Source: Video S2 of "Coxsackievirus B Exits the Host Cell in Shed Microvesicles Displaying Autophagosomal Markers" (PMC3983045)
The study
The authors put the gene for "fluorescent timer" protein into coxsackievirus B3 (Timer-CVB3) and use this virus to follow infection and spread in several kinds of cultured cell.

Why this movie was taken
It is a higher-magnification view of one area (region 1) of a wider time-lapse, Video S1. Neural progenitor and stem cells (NPSCs; apparently from mice) were differentiated in culture for 5 days, then infected with Timer-CVB3 (moi 0.1). Timer protein is made along with the viral proteins and cut free; it is green when recently made and matures slowly to red, so green marks recent and red matured protein; yellow means both. Grey is Hoffman modulation contrast (transmitted light). Single merged panel with black side bars; no clock or scale bar is visible in the frames seen. 36 frames over about 6 h; the interval is given as 15 min in the results but 10 min in the methods. Related stills are labelled 47 to 53 h after infection. Focus was adjusted occasionally.

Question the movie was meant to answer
How do the location and colour of the timer protein, and the appearance of infected cells and their surroundings, behave over several hours?

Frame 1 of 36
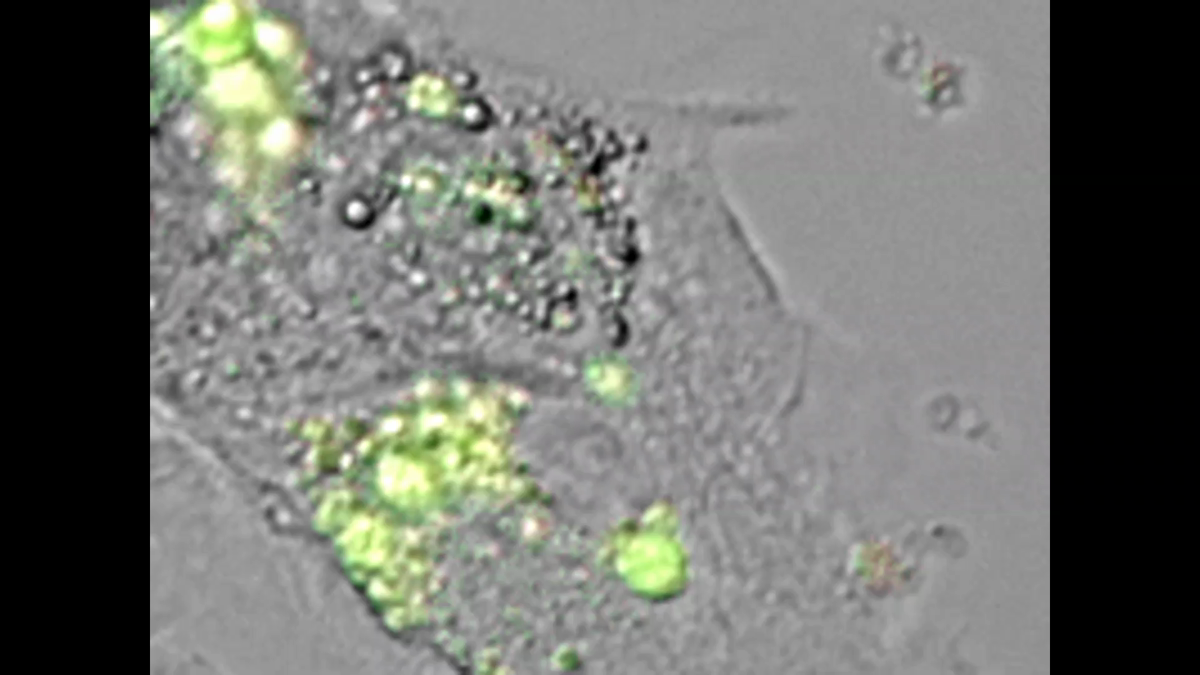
Coxsackievirus B3 is a positive-strand RNA virus whose genome is translated in the cytoplasm into one polyprotein, which viral proteases then cut apart. Timer is cut free along with the viral proteins, so its fluorescence marks where viral products have been made and its maturation gives their age. It does not label virions directly. Enteroviruses are known to remodel host membranes and autophagy pathways for replication, and classically they leave by lysis. The movie can test whether timer stays put, ages, or moves out of cells that remain intact.

About two days into infection, at least one differentiated NPSC holds abundant timer yet still looks attached and spread, with a thin lamella and a clear nucleus with its nucleolus. Free cytosolic protein should spread evenly, but here timer is packed into clustered round bodies beside the nucleus, mostly as a mix of new and matured protein. A large, separate body on the nucleus's other side carries mostly recent protein. The neighbouring region is crowded with refractile granules, probably vacuoles or lipid droplets, with only patchy timer. Small bodies on the bare substrate carry faint, more matured signal and could be shed material or debris. One frame cannot show whether the large bodies lie inside cells, on top of them, or were taken up from dead neighbours.

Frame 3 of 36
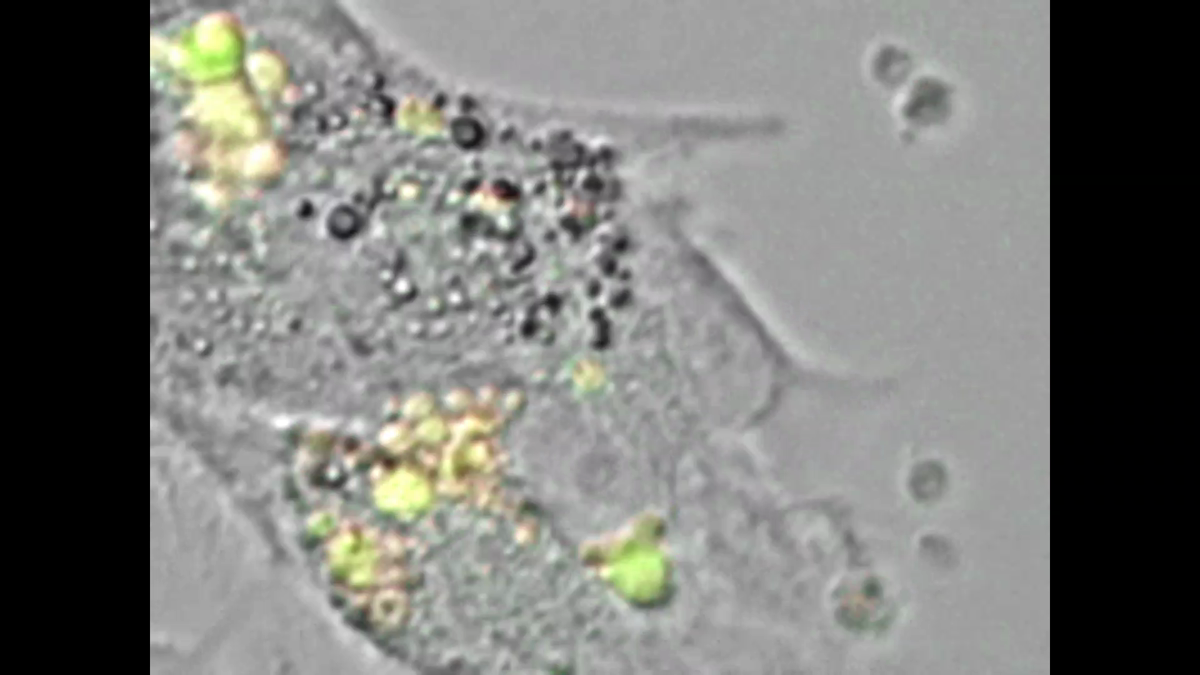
The infected cell keeps its timer packaged, and the packages look older mainly because recent signal is lost. Across the stores it falls by nearly half in two intervals while matured signal does not rise. Maturation alone should add matured protein as it uses up recent protein, and it is slow for this fluorophore, so bleaching of the immature form or channel balance probably contributes. In the vesicle cluster beside the nucleus, most small bodies lose more of the recent signal, while the largest body there and the one across the nucleus stay rich in it. The difference between neighbouring bodies suggests separate compartments that filled at different times or do not mix freely, although the brightest bodies are partly overexposed. At least one small body now looks ring-like, hinting at a membrane-bound vesicle, though the changed focus alone can produce a ring.

The nucleus and nucleolus remain clear, and the cells still remodel their margin: the lamella's edge draws inward below a thin process already present, while a folded rim appears lower down. That fits living, motile cells. No timer body is seen leaving.

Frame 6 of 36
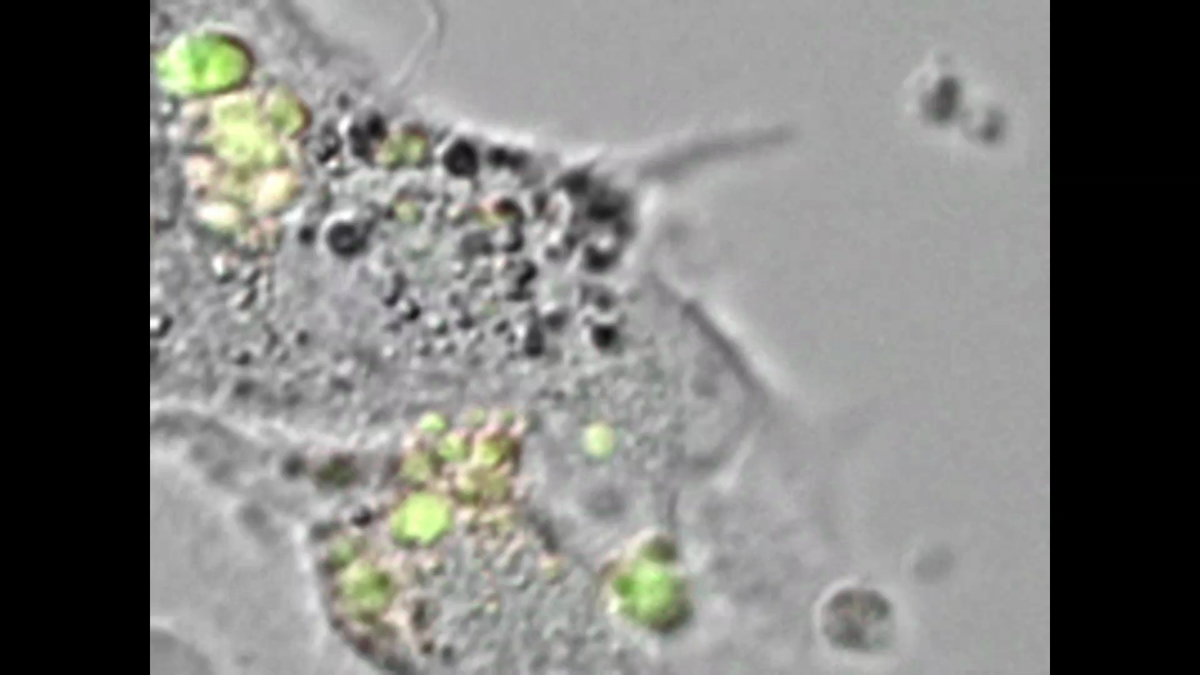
The cells keep timer packaged while rearranging the packages, and the balance of recent and matured signal swings rather than drifting one way. It turns toward recent protein, then matured, then recent again within three intervals, in both clusters together. Timer maturation is one-way and resupply of every store at once is unlikely, so these swings probably reflect focus or channel balance. The contrast between the largest bodies and the small vesicles persists through them.

One isolated body moves relative to the nucleus, starting near its upper border and ending over it, close to the nucleolus. It stays compact, probably carried as a discrete vesicle above or below the nucleus. In the upper cluster, the large body becomes a broad oval with unlabelled pockets, which could mean merging or overlap of neighbouring compartments.

The granule-rich cell pulls in its edge: granules crowd against the base of the outer process, where a bright rim suggests local thickening. The process stays extended, consistent with active contraction rather than lysis. A rounded, granular particle just beyond the large body carries mostly matured timer. It could be shed material or debris from a dead cell; no timer-filled body is seen leaving.

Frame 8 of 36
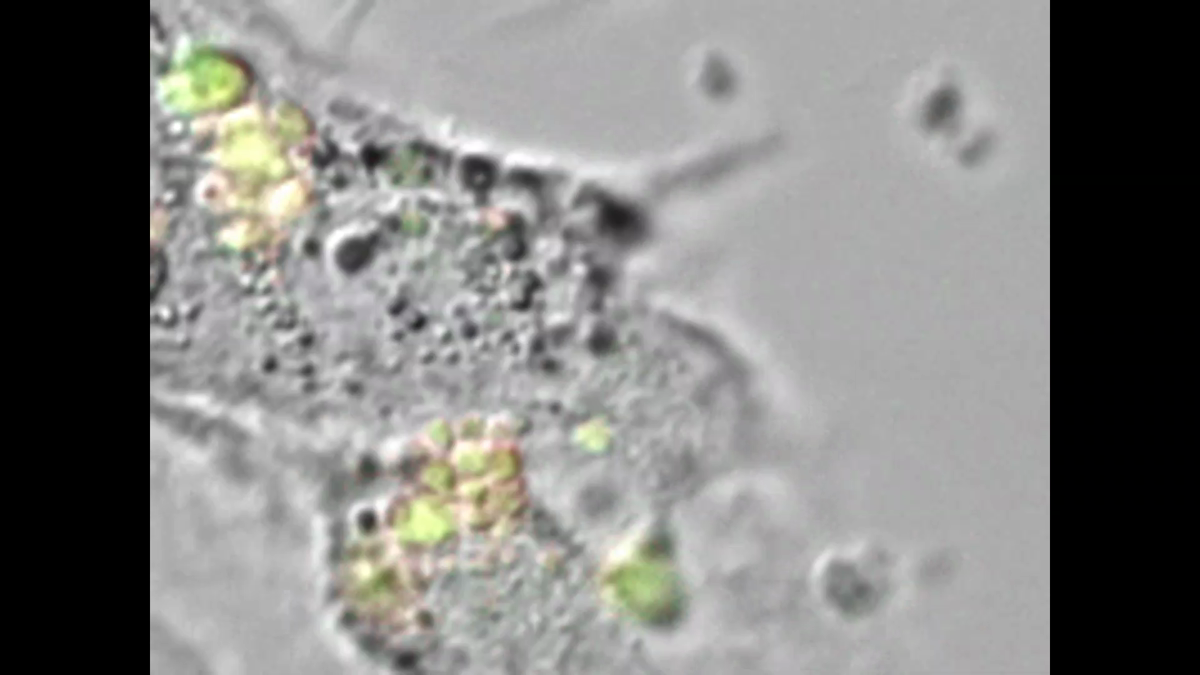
The infected cell keeps remodelling its edge and moving contents inward while its main timer stores stay put. A pair of small bodies in the thin process on the cluster's far side from the nucleus, at least one with timer at the start, moves stepwise to the cluster's border. That direction fits retrograde transport along microtubules, though retraction of the process could carry them too.

The lamella's smooth outer margin draws in and curls into a thick fold, and a pale rounded bulge appears beside the large body across the nucleus. Actomyosin contraction with ruffling or blebbing would explain both; a single bulge does not show that the cell is dying, and the nucleolus remains visible.

Small bodies in the cluster remain separate, some with rims richer in matured protein, but changed focus makes rims and the large body's more mixed colour unreliable as age readings. The body over the nucleus has nearly stopped moving. No timer body is seen leaving. The rounded particle just beyond the large body still carries matured timer in the middle of the interval but none at the end, and the new particle over bare substrate carries no clear timer.

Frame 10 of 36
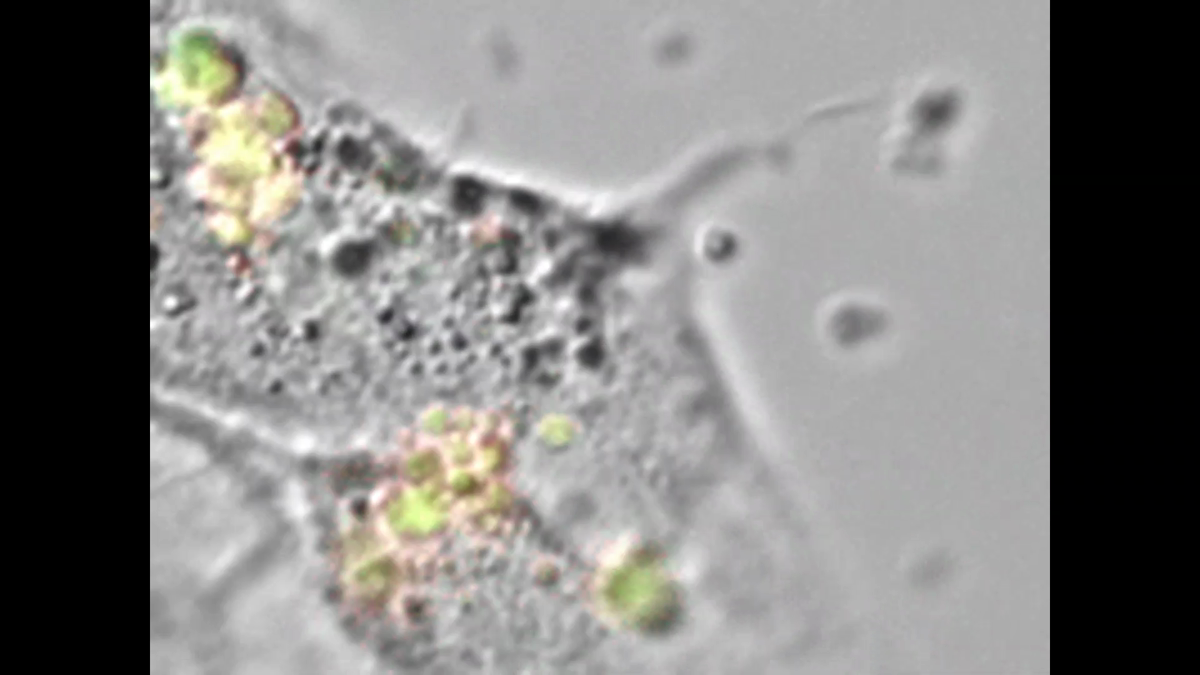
The cell spreads again, so the curled lamella was a reversible ruffle or retraction rather than the start of collapse. The lamella first rounds up behind a thick, curved fold. It then flattens quickly into a broad sheet with a smooth, taut margin running from the base of the thin process past the large timer body, and the pale bulge no longer stands out. The process also reaches farther, its tip drawn into a fine thread. Actin-driven protrusion with new adhesion probably explains both, though changed focus may help reveal the thread. Such coordinated movement argues against lysis, which weakens the case for the bulge as a sign of dying.

The isolated timer body sits still at first, then shifts modestly toward the vesicle cluster without touching it. Part of that is shared with the nucleolus, so active transport is uncertain. The clustered bodies stay separate and the large body stays put. Particles newly seen outside the cell lack clear timer, so no release is evident.

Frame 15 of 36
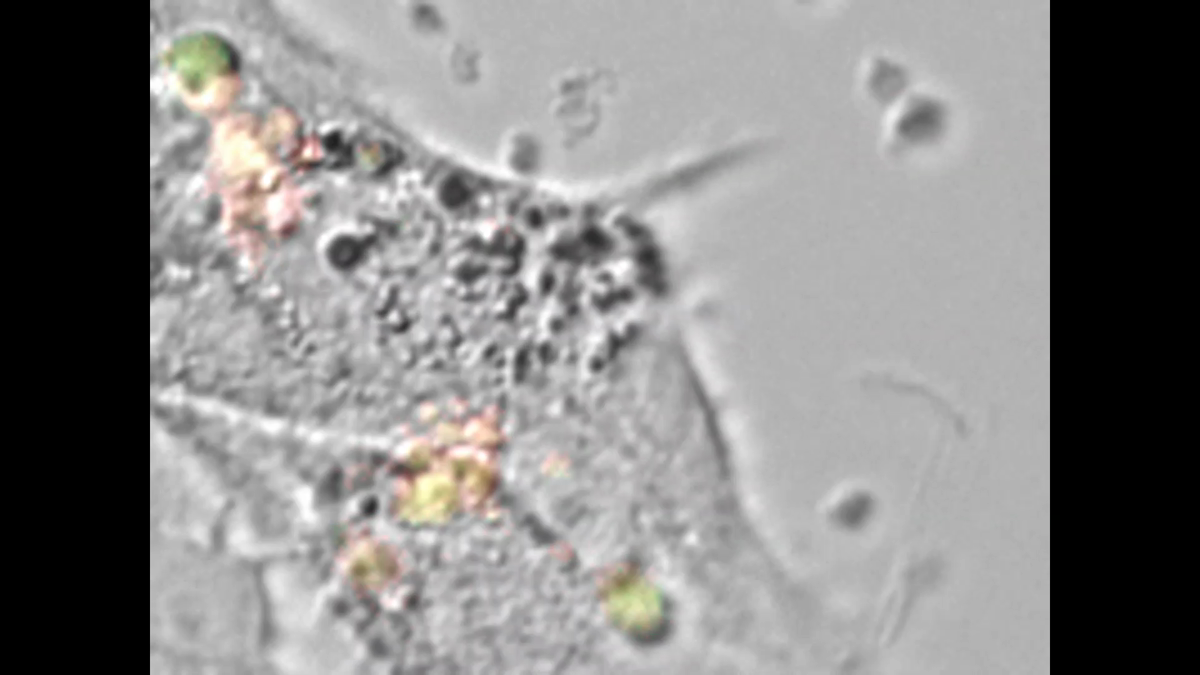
The timer stores lose signal and shift toward matured protein, but the shift does not show that they are ageing. In both clusters matured signal also falls, by roughly a third to under a half, while recent signal falls by more than half; maturation alone would raise the matured form. The large body across the nucleus shifts with them, and its difference from the neighbouring cluster hardly changes. Bleaching, focus and channel balance could explain most of this, and the last frame partly relents. The far-end body of the upper cluster stands out more strongly as rich in recent protein, but mainly from the step at which focus sharpens.

The isolated body stays over the nucleus, where it becomes smaller, dimmer and more matured in colour in that same refocusing step. That abrupt change is more likely optical than maturation.

The cell does not sustain its far reach: the process loses its fine tip early and persists as a straight, shorter extension. At its base, the tight granule clump loosens, and granules fill the corner up to the margin, probably as local contraction relaxes. The lamella stays spread and continuous, arguing against lysis. Particles passing outside carry no clear timer.

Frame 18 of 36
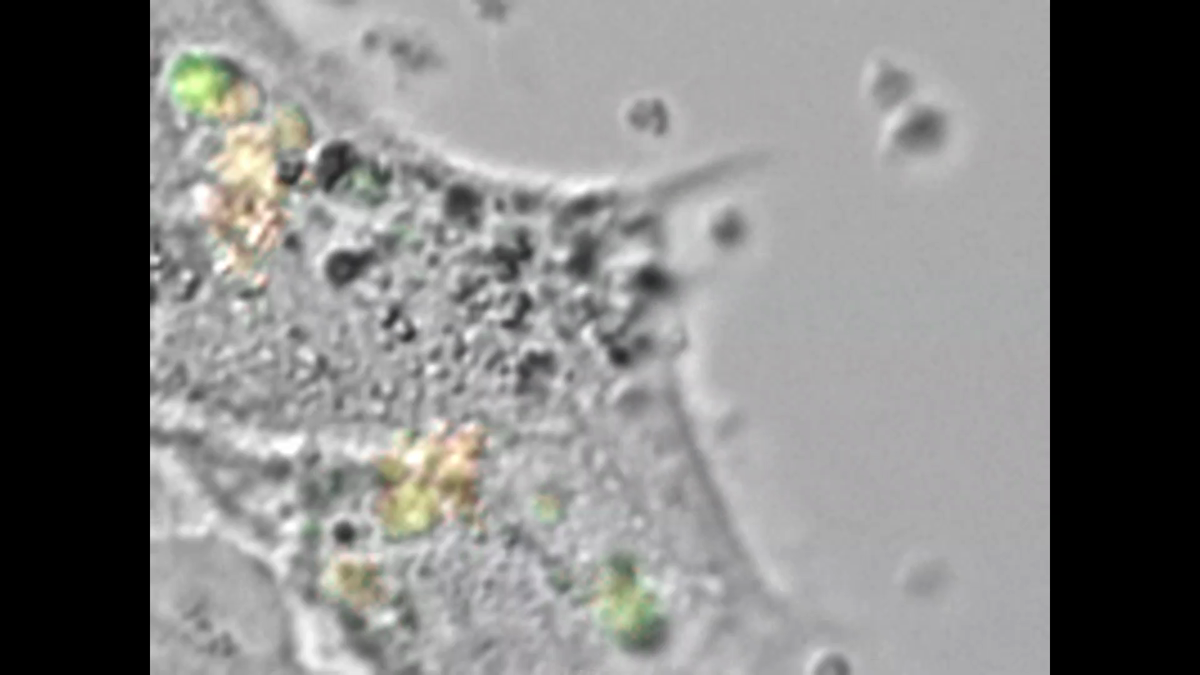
The timer stores swing toward recent protein almost at once across both clusters, the isolated body and the granules beside the upper cluster. Maturation cannot reverse, and simultaneous resupply of scattered compartments is unlikely, so focus or channel balance is the better explanation. It also means that the colour in any one frame is a poor guide to age.

What persists is separation: at the far end of the upper cluster, a compartment rich in recent protein and its more matured partner change their relative position yet stay distinct, so their contents probably do not mix freely. The large body across the nucleus looks elongated and lobed, mostly in the last step, because a small, darker compartment against its near end comes into view as a separate body; budding is not evident. The isolated body drifts farther than the nearby cluster, away from the granule-rich corner, and becomes fainter.

The dense granules at that corner spread apart while the lamella and shortened process persist, again suggesting local relaxation rather than lysis. Clumped particles passing outside carry no clear timer, so release is still not evident.

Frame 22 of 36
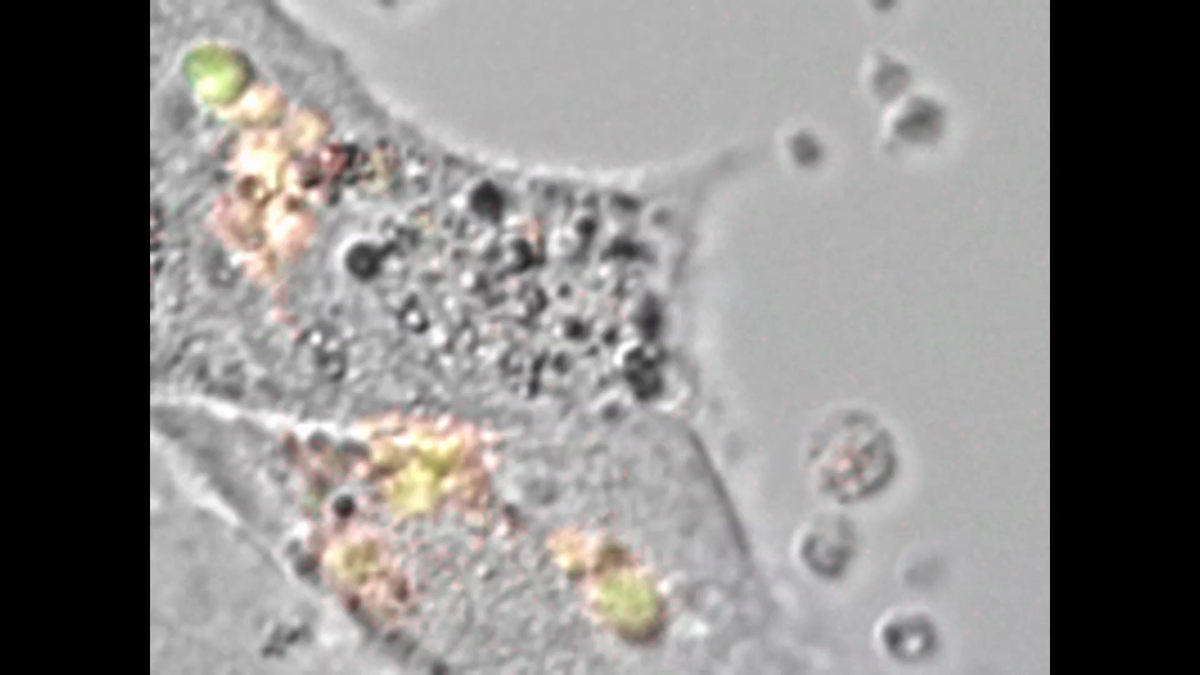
The infected cell gathers its packaged timer. The isolated body travels on toward the large body across the nucleus and ends beside the small, darker compartment at that body's near end. The move is gradual, while the large body shifts little. Directed transport along microtubules could bring vesicles together this way, but drift is possible, and contact in one plane does not show fusion. The large body stays rounded, with its smaller neighbour distinct.

All the stores look more matured at the last step, but the change is abrupt and shared, and scattered matured-channel speckle appears too, so channel balance or gain explains much of it. The dark vesicles beside the upper cluster show matured signal one step earlier; it comes and goes as their plane changes, a weak hint that they hold older protein.

The process shortens and bends, yet the margin stays continuous, arguing against lysis. A granular round particle outside carries matured-timer speckles at the last step that neighbouring particles lack, so real timer is likelier than channel noise. It could be shed vesicular material or debris, but it appears already detached, so its source is unknown.

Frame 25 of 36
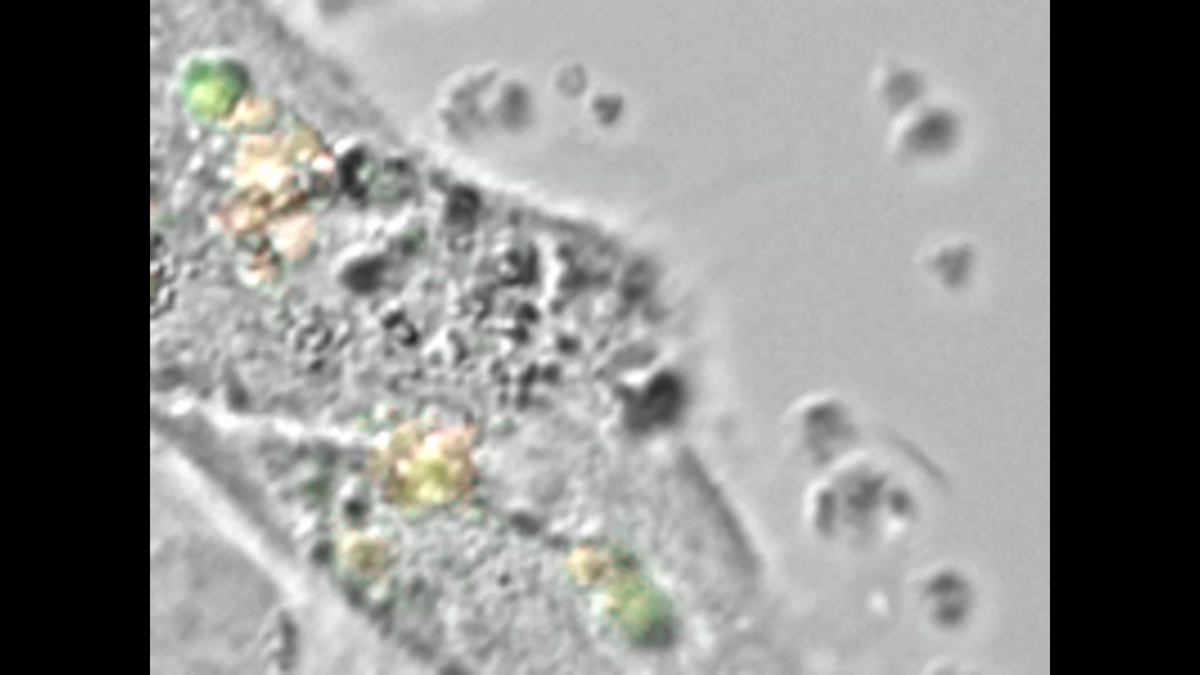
The granule-rich cell now pulls in its outer corner. Its free edge changes from a concave arc, held out by the process, to a convex, sloping shoulder, while the process dwindles to a barely visible thread. This fits loss of adhesion at the tip followed by actomyosin recoil. Granules at the corner's lower end gather early into a dark, raised mass that persists at the margin. They may be crowding into a thickened edge or bulge, though attached debris could contribute. The neighbouring lamella stays smooth, so this is local retraction, not evident lysis.

The isolated timer body stays beside the large body, and the two shift slightly together with the dark compartment between them. That favours tethering over chance drift, but their different colours within the same frame argue against full mixing.

The stores look richer in recent protein at the last step only because matured signal drops by nearly half at once while recent signal falls less, so channel balance probably explains it. The outside clump still shows matured speckles in the first two of these steps, when its neighbours show none, and loses them with that general drop. It probably did carry some timer, from an unknown source.

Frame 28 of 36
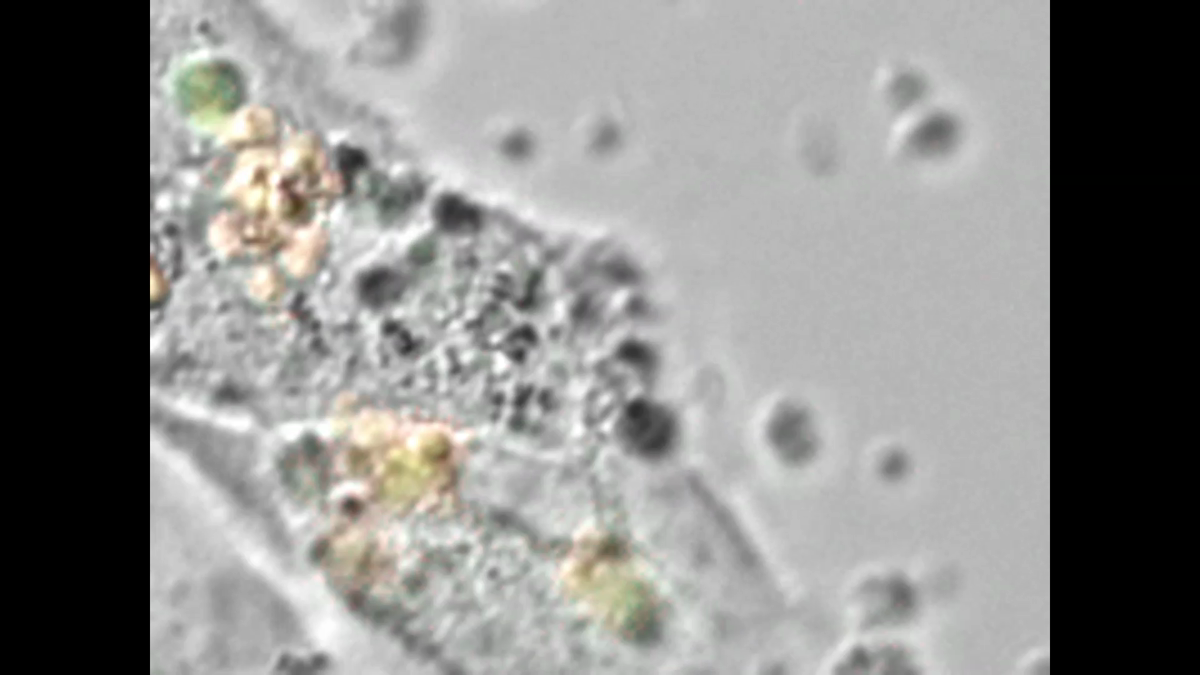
The granule-rich cell's retracting corner breaks up into rounded bulges. The raised mass settles into a compact sphere at the margin, and more rounded bodies line the edge above it, giving a scalloped outline where the process once pulled it taut. Probably loss of adhesion leaves slack cortex that blebs, or crowds large vesicles against the membrane; particles sticking from outside would look similar. They could be precursors of shed vesicles, but none visibly detaches and none carries clear timer. The smooth lamella beside them still argues against whole-cell lysis.

In the infected cell, the isolated body and the large body draw closer, the space between their centres shrinking by about a third. The isolated body still forms its own bright spot, older in colour, beside the dark compartment, so mixing is not evident. The lower timer cluster shifts modestly away from them and reappears more fully after a dim frame, without clearly loosening. The upper cluster resolves into separate bodies, though focus may explain that. Either way, the timer stays in discrete packages. Particles outside show no clear timer.

